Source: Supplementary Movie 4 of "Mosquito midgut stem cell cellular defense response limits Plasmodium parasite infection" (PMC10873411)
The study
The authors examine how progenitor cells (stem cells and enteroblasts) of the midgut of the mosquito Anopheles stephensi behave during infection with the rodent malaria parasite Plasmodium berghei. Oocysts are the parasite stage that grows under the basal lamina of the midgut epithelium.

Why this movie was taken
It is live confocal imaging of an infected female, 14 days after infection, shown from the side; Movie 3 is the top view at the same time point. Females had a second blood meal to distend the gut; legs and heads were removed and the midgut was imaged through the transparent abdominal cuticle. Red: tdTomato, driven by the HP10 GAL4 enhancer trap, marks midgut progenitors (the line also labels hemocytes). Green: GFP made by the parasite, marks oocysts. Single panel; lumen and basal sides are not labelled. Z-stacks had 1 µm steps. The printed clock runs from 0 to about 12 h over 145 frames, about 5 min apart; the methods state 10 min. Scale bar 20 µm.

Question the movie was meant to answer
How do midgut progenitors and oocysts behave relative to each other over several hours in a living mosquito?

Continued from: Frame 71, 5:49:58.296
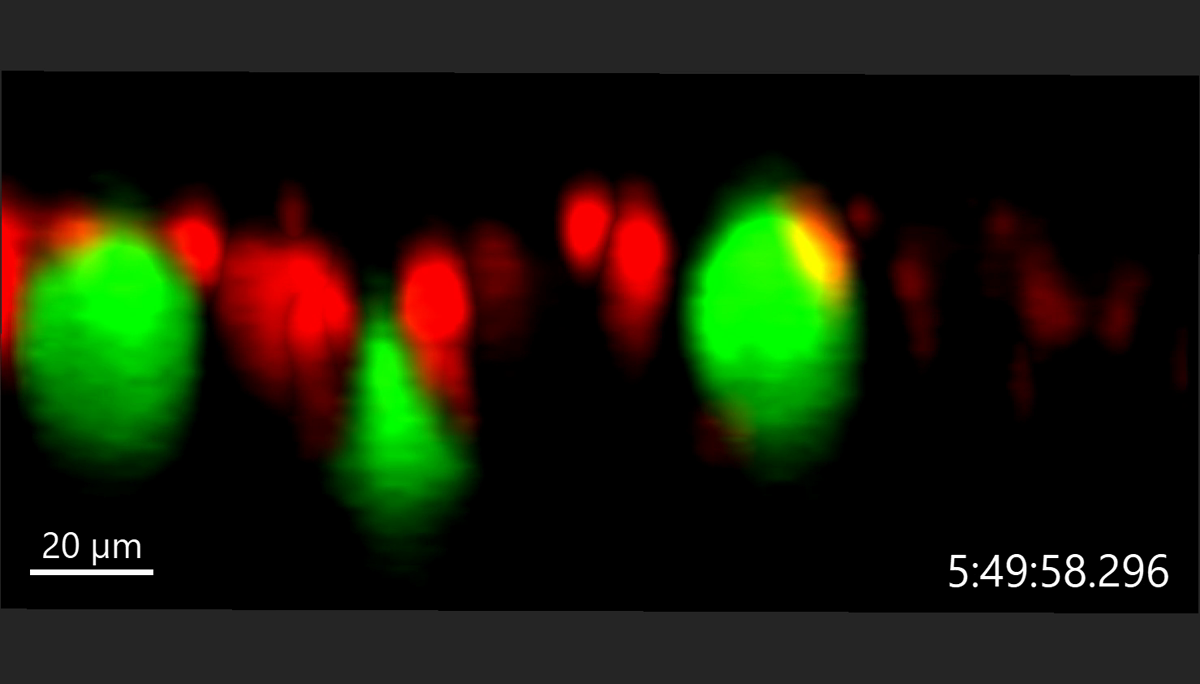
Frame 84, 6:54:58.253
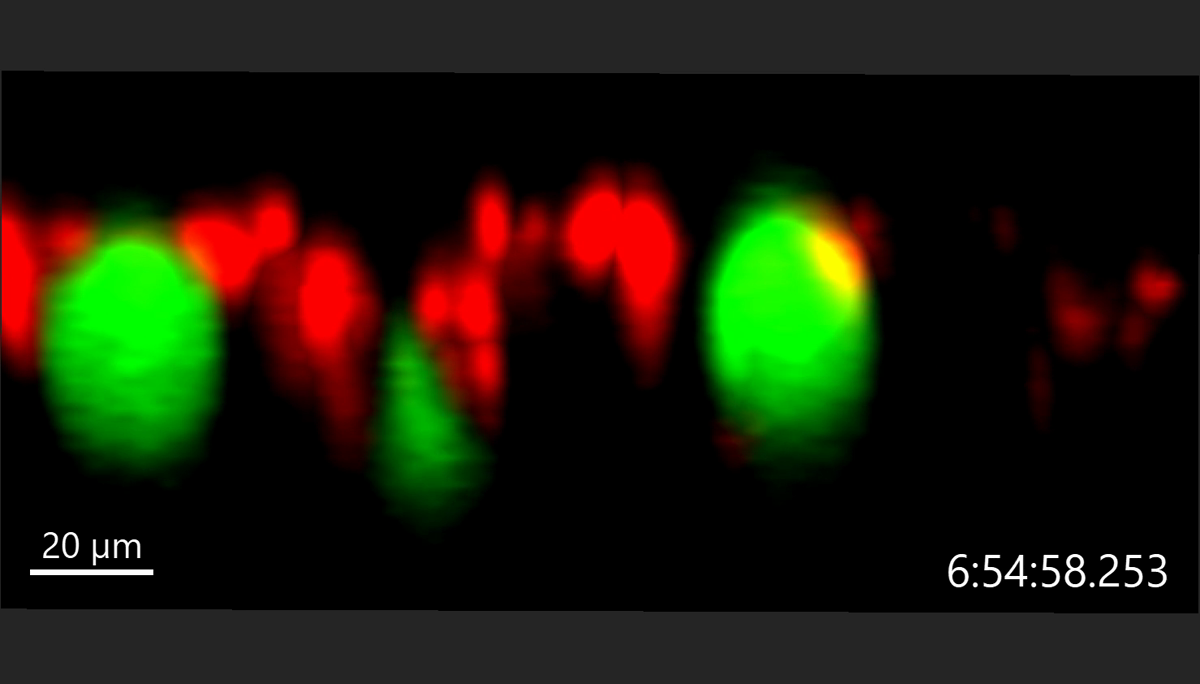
The middle oocyst goes on losing GFP and volume while progenitors keep hold of both flanks. Its remaining signal roughly halves at a steady pace between 5:50 and 6:55, and its visible body becomes about 10 µm shorter and 5 µm narrower, while the other oocysts change little. The matching top view shows the same fading with the parasite in place, so it is not simply slipping out of the imaged plane. Damage, with GFP leaking out or being degraded, fits best. Whether the progenitors cause the loss remains unproven.

The far-side progenitor broadens by 6:10, then its outer end resolves into two lobes, with a third swelling along its tail. From above, it lies on the oocyst and divides into rounded lobes that still touch, so one cell reshaping, dividing or breaking up is likelier than cells overlapping in depth. The near-side progenitor becomes narrower, with a longer tail.

Outer traffic continues. A small body leaves the wedge before the farthest oocyst at 5:55 and reaches the middle oocyst's far-side progenitor by 6:10. Another touches the farthest oocyst at 6:10; by 6:20 the tdTomato-positive bodies around the wedge have merged, and by 6:55 they part again, suggesting cells crossing. The farthest oocyst keeps its cap and its GFP, so contact alone does not bring rapid loss.

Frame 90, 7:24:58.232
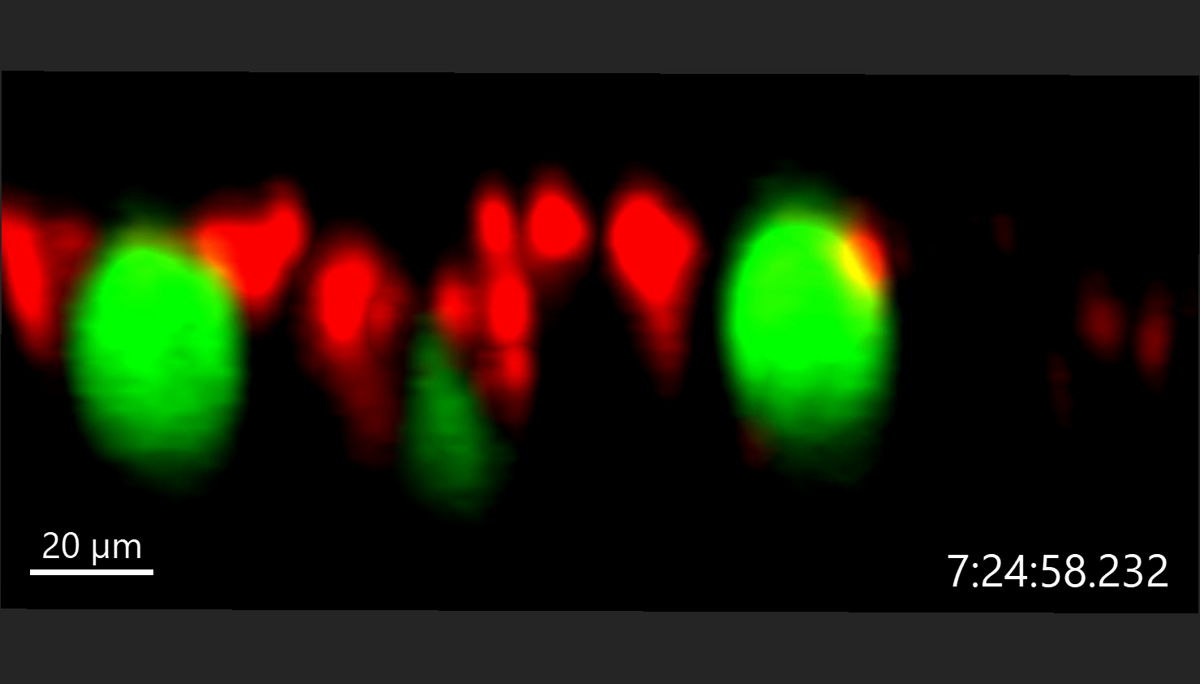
The two tdTomato-positive bodies before the farthest oocyst behave as separate cells: one leaves while the wedge-shaped progenitor stays put, supporting my suggestion of cells crossing. At 7:00 the outer cell stretches toward the middle oocyst; by 7:05 it has detached, and by 7:15 it rests beside the upright lobe, having gained about 7 µm from the wedge. Most of this happens in the first 15 minutes, and it then rounds up, which fits another hemocyte-like crawl.

The middle oocyst loses about a third of its remaining GFP in this half hour and shortens slightly, while its neighbours stay bright. Its far-side progenitor shows three lobes along the flank. In the matching top view these are now at least four mostly separate, rounded bodies spread over the parasite, so division or fragmentation fits better than lobes of one intact cell; nuclei are unlabelled, so the two cannot be told apart. The near-side progenitor gains a small, dim lobe facing the parasite by 7:25, perhaps a new protrusion.

At the farthest oocyst, the cap's outer part brightens and overlaps the parasite less, perhaps by bulging outward or merging with the small body beside it.

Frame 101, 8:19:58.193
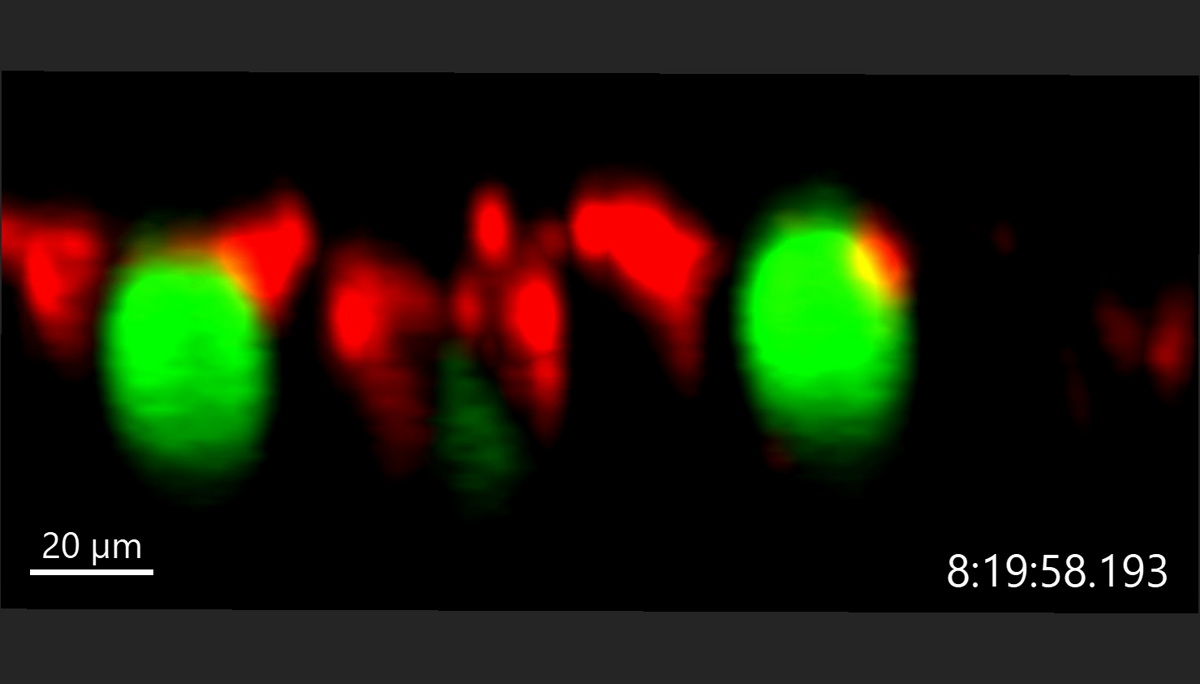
The shrinking middle oocyst is being closed over by its neighbouring progenitors. The near-side cell's small lobe grows into a broad, dim shoulder over the parasite's basal end, and by 8:20 it almost meets the far-side cell's inner lobe. Its bright core meanwhile stays on the side away from the oocyst. This is probably an actin-supported extension into space the parasite has given up, though overlapping cells could look similar. The oocyst's GFP keeps fading gradually and its basal tip recedes, while both neighbouring oocysts stay bright, so the loss remains selective.

The outer cell beside the upright lobe turns back: it touches the wedge-shaped progenitor by 7:45 and is compact against it by 7:50, leaving a faint body behind. It stretches out again at 8:00, then retracts, consistent with a hemocyte probing back and forth.

The farthest oocyst's cap regains its overlap by 7:45, so the reduction I noted was a fluctuation, not detachment.

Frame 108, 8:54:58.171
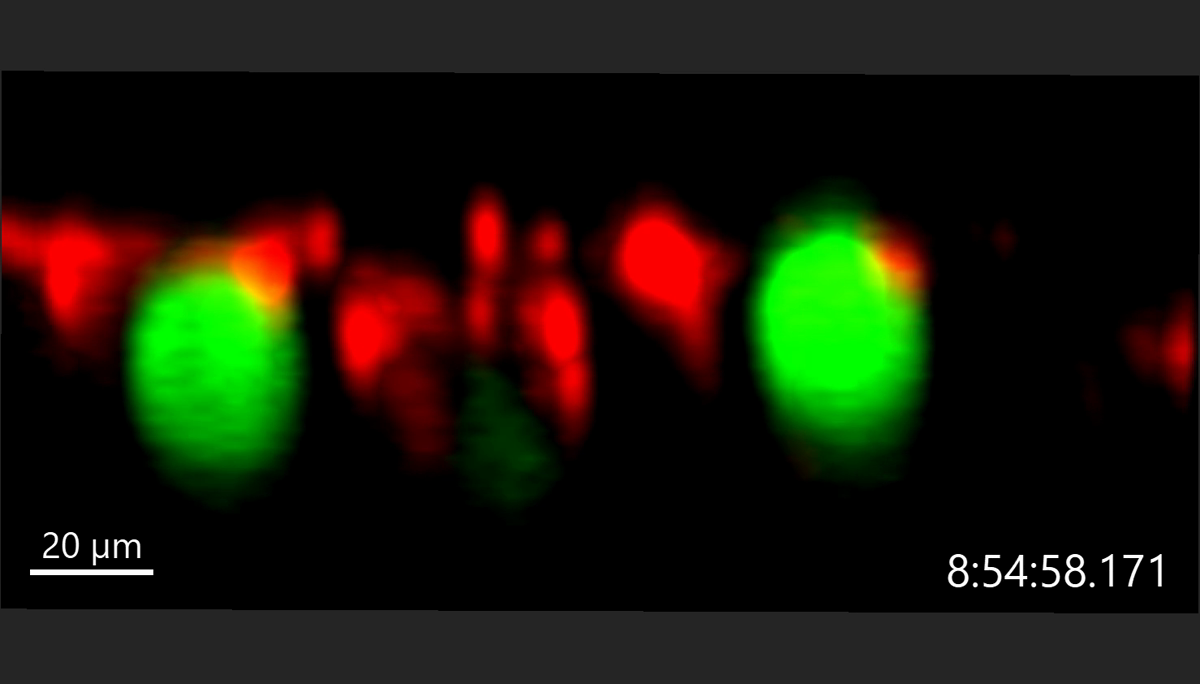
The first oocyst is now gaining tdTomato-positive cover as the middle one declines. From about 8:40 the progenitor on the first oocyst's far shoulder shifts roughly 5 µm onto it relative to the parasite, while a small body separates at its outer edge. A thin band then stretches over the basal end by 8:55. This is probably progenitors re-spreading across the oocyst, though the small body could be a hemocyte or a lobe of the same cell. The oocyst's GFP dims by less than a tenth, to a level it has had before in this movie, so fluctuation or light blocked by overlying cells is as likely as early damage; the farthest oocyst stays bright.

The middle oocyst keeps fading, and its basal tip recedes another few micrometres. The far-side inner lobe joins the small body above it, but its gap to the near-side shoulder scarcely closes, so enclosure has stalled or is slow.

The outer lobe on the wedge-shaped progenitor disappears between 8:25 and 8:30, leaving the wedge in place. A hemocyte leaving the imaged plane or rapid retraction could explain this.

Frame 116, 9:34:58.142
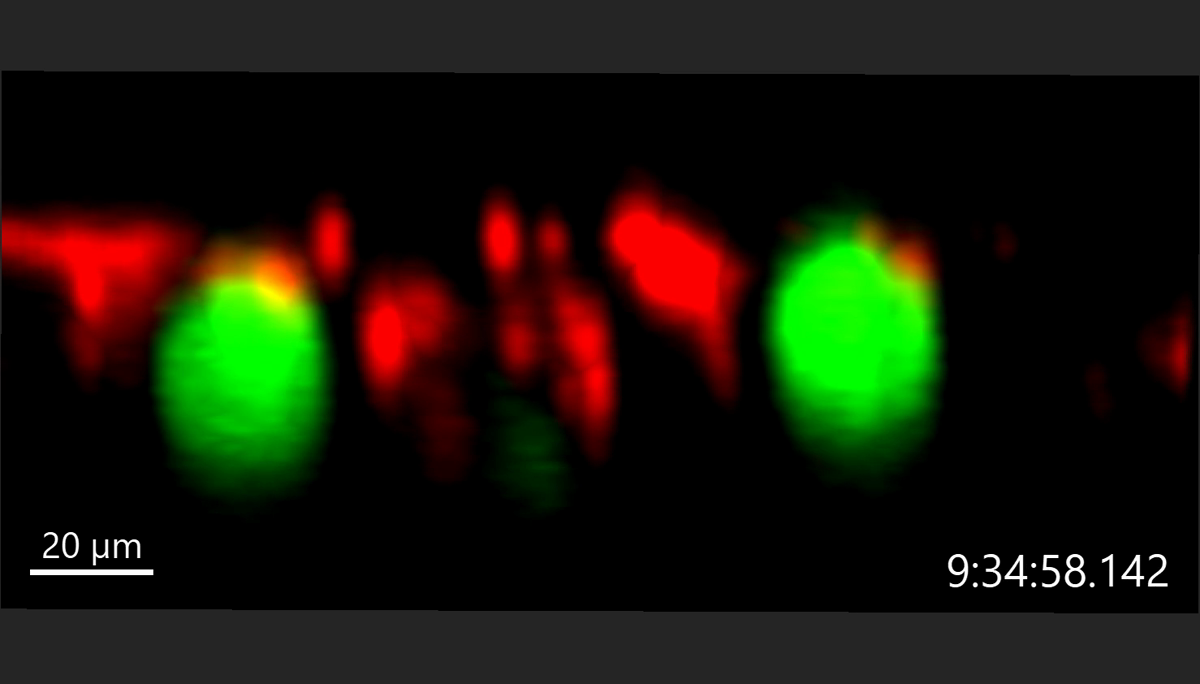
The middle oocyst has nearly lost its GFP, while the progenitor cover spreading over the first oocyst thins instead of becoming a sealed cap. The first oocyst's shoulder cell dims and flattens against it, the small outer body separates by 9:10, and the band on the other side pulls clear by 9:35. The oocyst keeps its size and a bright core, so its modest dimming has not become a similar collapse. The separation is consistent with that small body being another cell, perhaps a hemocyte.

At the middle oocyst, a tdTomato-positive lobe parts from the outer body and settles several micrometres inward above the receding parasite, probably progenitor cytoplasm occupying vacated space. Its gap to the near-side shoulder remains, so closure is incomplete.

A small cell appears beside the wedge between 9:10 and 9:15, then merges with its outline by 9:35; a hemocyte re-entering the plane fits, though a new protrusion is possible. The farthest oocyst's cap gains a small spot near the basal tip, perhaps a thin extension, without GFP loss.

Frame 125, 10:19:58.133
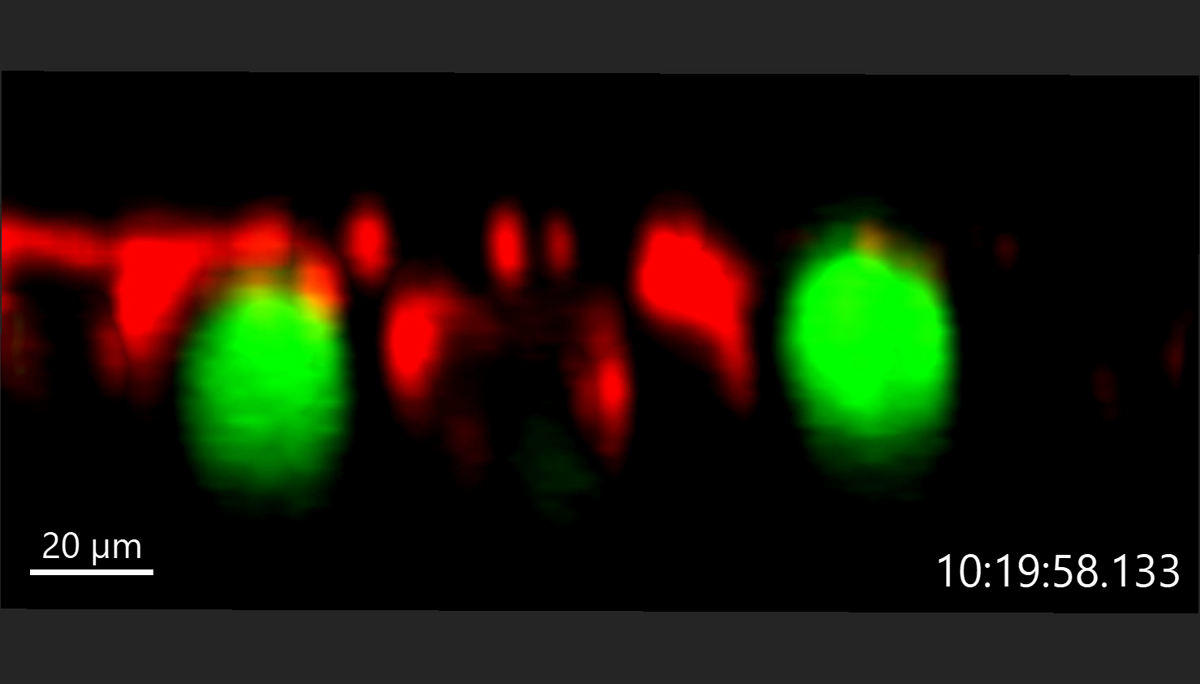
Progenitors cover the first oocyst again, so the thinning I noted earlier was a pause rather than withdrawal. The far-shoulder cell gathers into a bright, upright body against the parasite by 10:05. From the other side, a faint strand crosses the basal end by 10:10, and by 10:20 a bright lobe fills it. Slow reshaping followed by a fast advance suggests actin-driven protrusion, though a hemocyte crawling over the outer face could supply that lobe. The oocyst keeps its size and most of its GFP.

At the middle oocyst, now barely detectable, the lobe that had settled inward fades by 10:00, while a dim tdTomato-positive arch comes to link the two flanking cells. Their cytoplasm may be thinning into a sheet over the remnant, but stacked cells remain possible. The two outer bodies above lag as the tissue slides about 4 µm, suggesting loose attachment.

The farthest oocyst's cap gradually loses its outer lobe, leaving a small basal spot; even this long-lived contact is changeable, while GFP stays bright.

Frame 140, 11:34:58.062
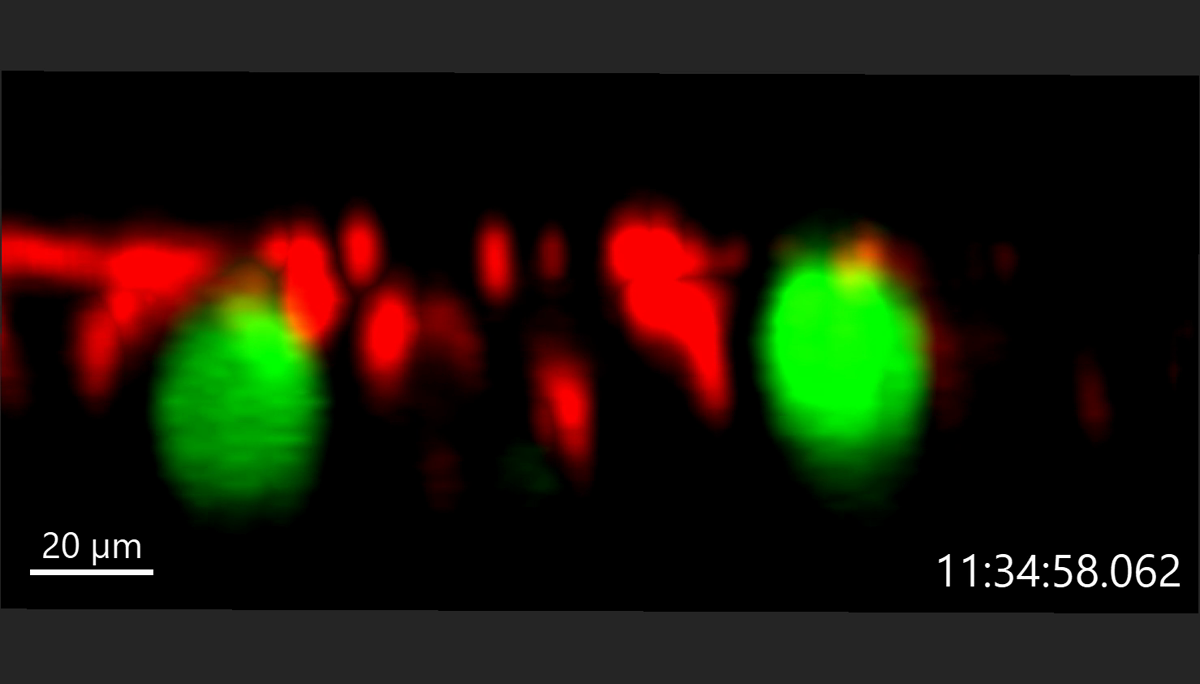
The first oocyst dims in this side view while progenitors reshape over its basal end. Its GFP falls gradually, by about 15% in total since 10:20, while it nearly keeps its size and the farthest oocyst stays bright. From above, the same oocyst dims only a few percent, although its signal there is close to the display limit, so a real loss is uncertain. Early leakage or degradation of GFP, slight sinking or a shifted section could explain it. Its brightest remaining part lies beside the dense shoulder cell, so shading by that cell alone explains this poorly. The covering cells form a nearly continuous layer around 11:00. By 11:35 the near-side wedge has thinned and a gap has opened, so this cover keeps being remodelled.

Beside the middle oocyst's faint remnant, the far-side progenitor moves about 4 µm inward relative to both neighbouring oocysts, probably taking up vacated space. The dim arch breaks up, so no stable sheet formed.

From 11:00, a rounded outer body separates from the wedge and sends a short process toward the farthest oocyst, perhaps a hemocyte probing; division remains untested. That oocyst's cap brightens again, and faint tdTomato appears down its far flank.

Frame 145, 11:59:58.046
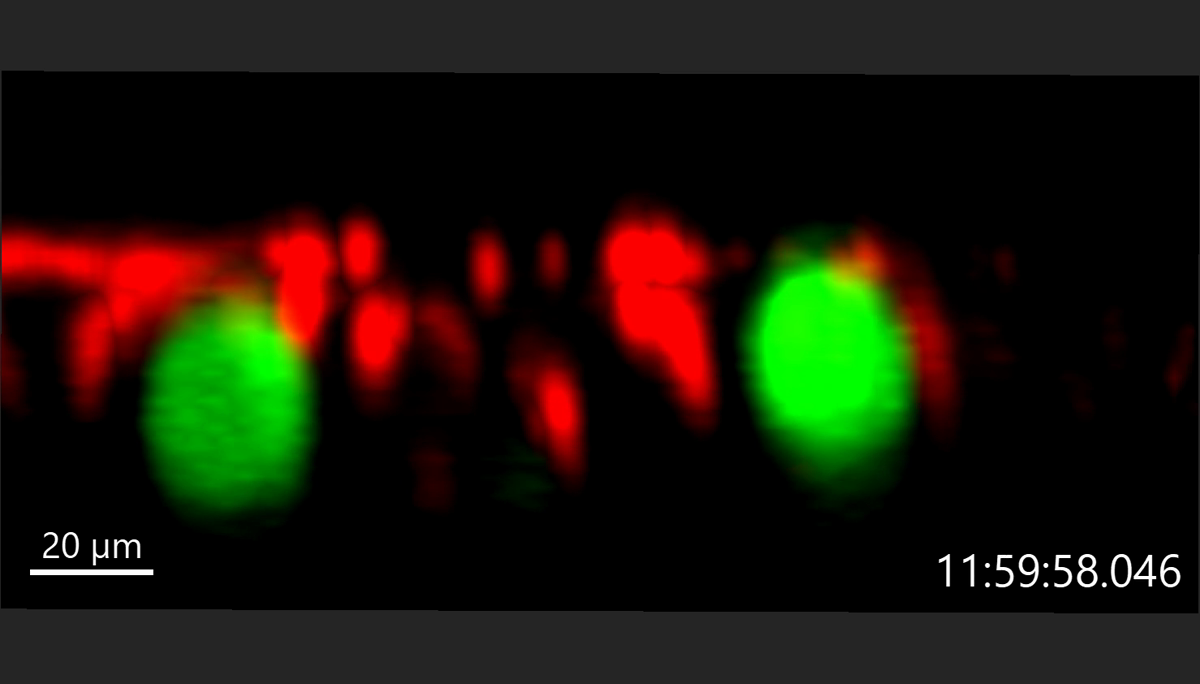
A tdTomato-positive strip brightens along the far flank of the farthest oocyst, which until recently was held mainly by its basal cap. The strip, already faint over some 20 µm at 11:35, nearly doubles in brightness by 11:45 and then holds as a continuous, curved band following the parasite for about 27 µm. It brightens along its length more than it lengthens, so a progenitor filling an existing extension, or a cell entering the imaged plane, fits better than a tip growing outward now. The oocyst stays bright.

The first oocyst's GFP barely changes over these 25 minutes, so its decline is slow or has paused, while a thin strand narrows the gap in its basal cover. The middle oocyst's remnant and far-side progenitor hold their places.

As oocysts and deeper progenitors slide about 2 µm, the outer bodies mostly lag, including the one on the wedge, whose process fades. That supports a loosely attached cell separate from the wedge, perhaps a hemocyte.

Over 12 hours, progenitors engage oocysts through lasting but reshaping contacts; one oocyst nearly lost its GFP, but this movie cannot show that progenitors caused it.

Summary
The midgut is kept intact by basal progenitors that can reshape and replace damaged enterocytes; here they share the tissue with growing oocysts. At 0:00, tdTomato-positive progenitors already touch GFP-positive oocysts. Over 12 hours they reshape, probably by actin-driven extension and contraction, while many contacts persist as the tissue slides. The middle oocyst's GFP dips by a third by 2:25 but recovers by 3:20. Between 4:40 and 5:00 it narrows abruptly between flanking progenitors and loses about a third of its GFP. After a pause it fades steadily, to under half of its starting signal by 6:10 and about 4% by 8:55, leaving a faint remnant. The progenitors follow the receding parasite, but no stable sheet closes over it. The first oocyst gains shifting cover from about 8:40 and dims in this view by 11:35, nearly keeping its size. The farthest oocyst holds a fluctuating cap, stays bright, and gains a tdTomato-positive strip along its flank by 12:00. Smaller cells, perhaps hemocytes, travel along the presumed basal face. If frames were really 10 minutes apart, all durations double.

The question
The movie answers partly. Progenitors do not ignore oocysts: they contact them, hold on for hours and keep remodelling around them. The 0:00, 3:05 and 5:50 frames show this at the middle oocyst, and all five show the farthest oocyst's cap. Flanking cells remain while the middle oocyst narrows (5:50), shrinks and dims (8:55) and nearly disappears (12:00). The top view with the same clock shows a progenitor lying on this oocyst, and the same GFP loss with the parasite still in place, so it did not merely leave the imaged plane. That selective loss fits parasite damage, but one example without a contact-free control cannot show that progenitors caused it. The bright farthest oocyst shows that contact alone does not cause rapid loss. Overlap in depth and tdTomato-labelled hemocytes limit certainty.

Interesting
First, the middle oocyst's neck, its first large lasting GFP loss and a 4 µm sinking of its far-side progenitor all fall in the same 20 minutes (4:40 to 5:00). This could mean sudden squeezing or capsule breach, then slow leakage. The timing is clear; what drives what is not. A capsule marker, a viability dye and actomyosin inhibition or progenitor ablation could test it.

Second, the progenitor on the failing oocyst does not stay one compact cell. From about 6:10 it becomes lobed, and the top view shows at least four rounded bodies by 7:25. It may be dividing, or it may be breaking up and dying alongside the parasite. A nuclear marker and a cell-death reporter would distinguish these.

Third, small tdTomato-positive cells move back and forth, covering about 15 µm in 15 minutes between 3:20 and 3:35, and one reaches the middle oocyst's tip just as it begins to narrow. They may be patrolling hemocytes; in *Anopheles gambiae*, responses that limit oocyst survival require hemocyte function [PMC5540282]. The movement is clear but the identity only probable. Separate hemocyte and progenitor markers, plus hemocyte depletion, would distinguish their roles.

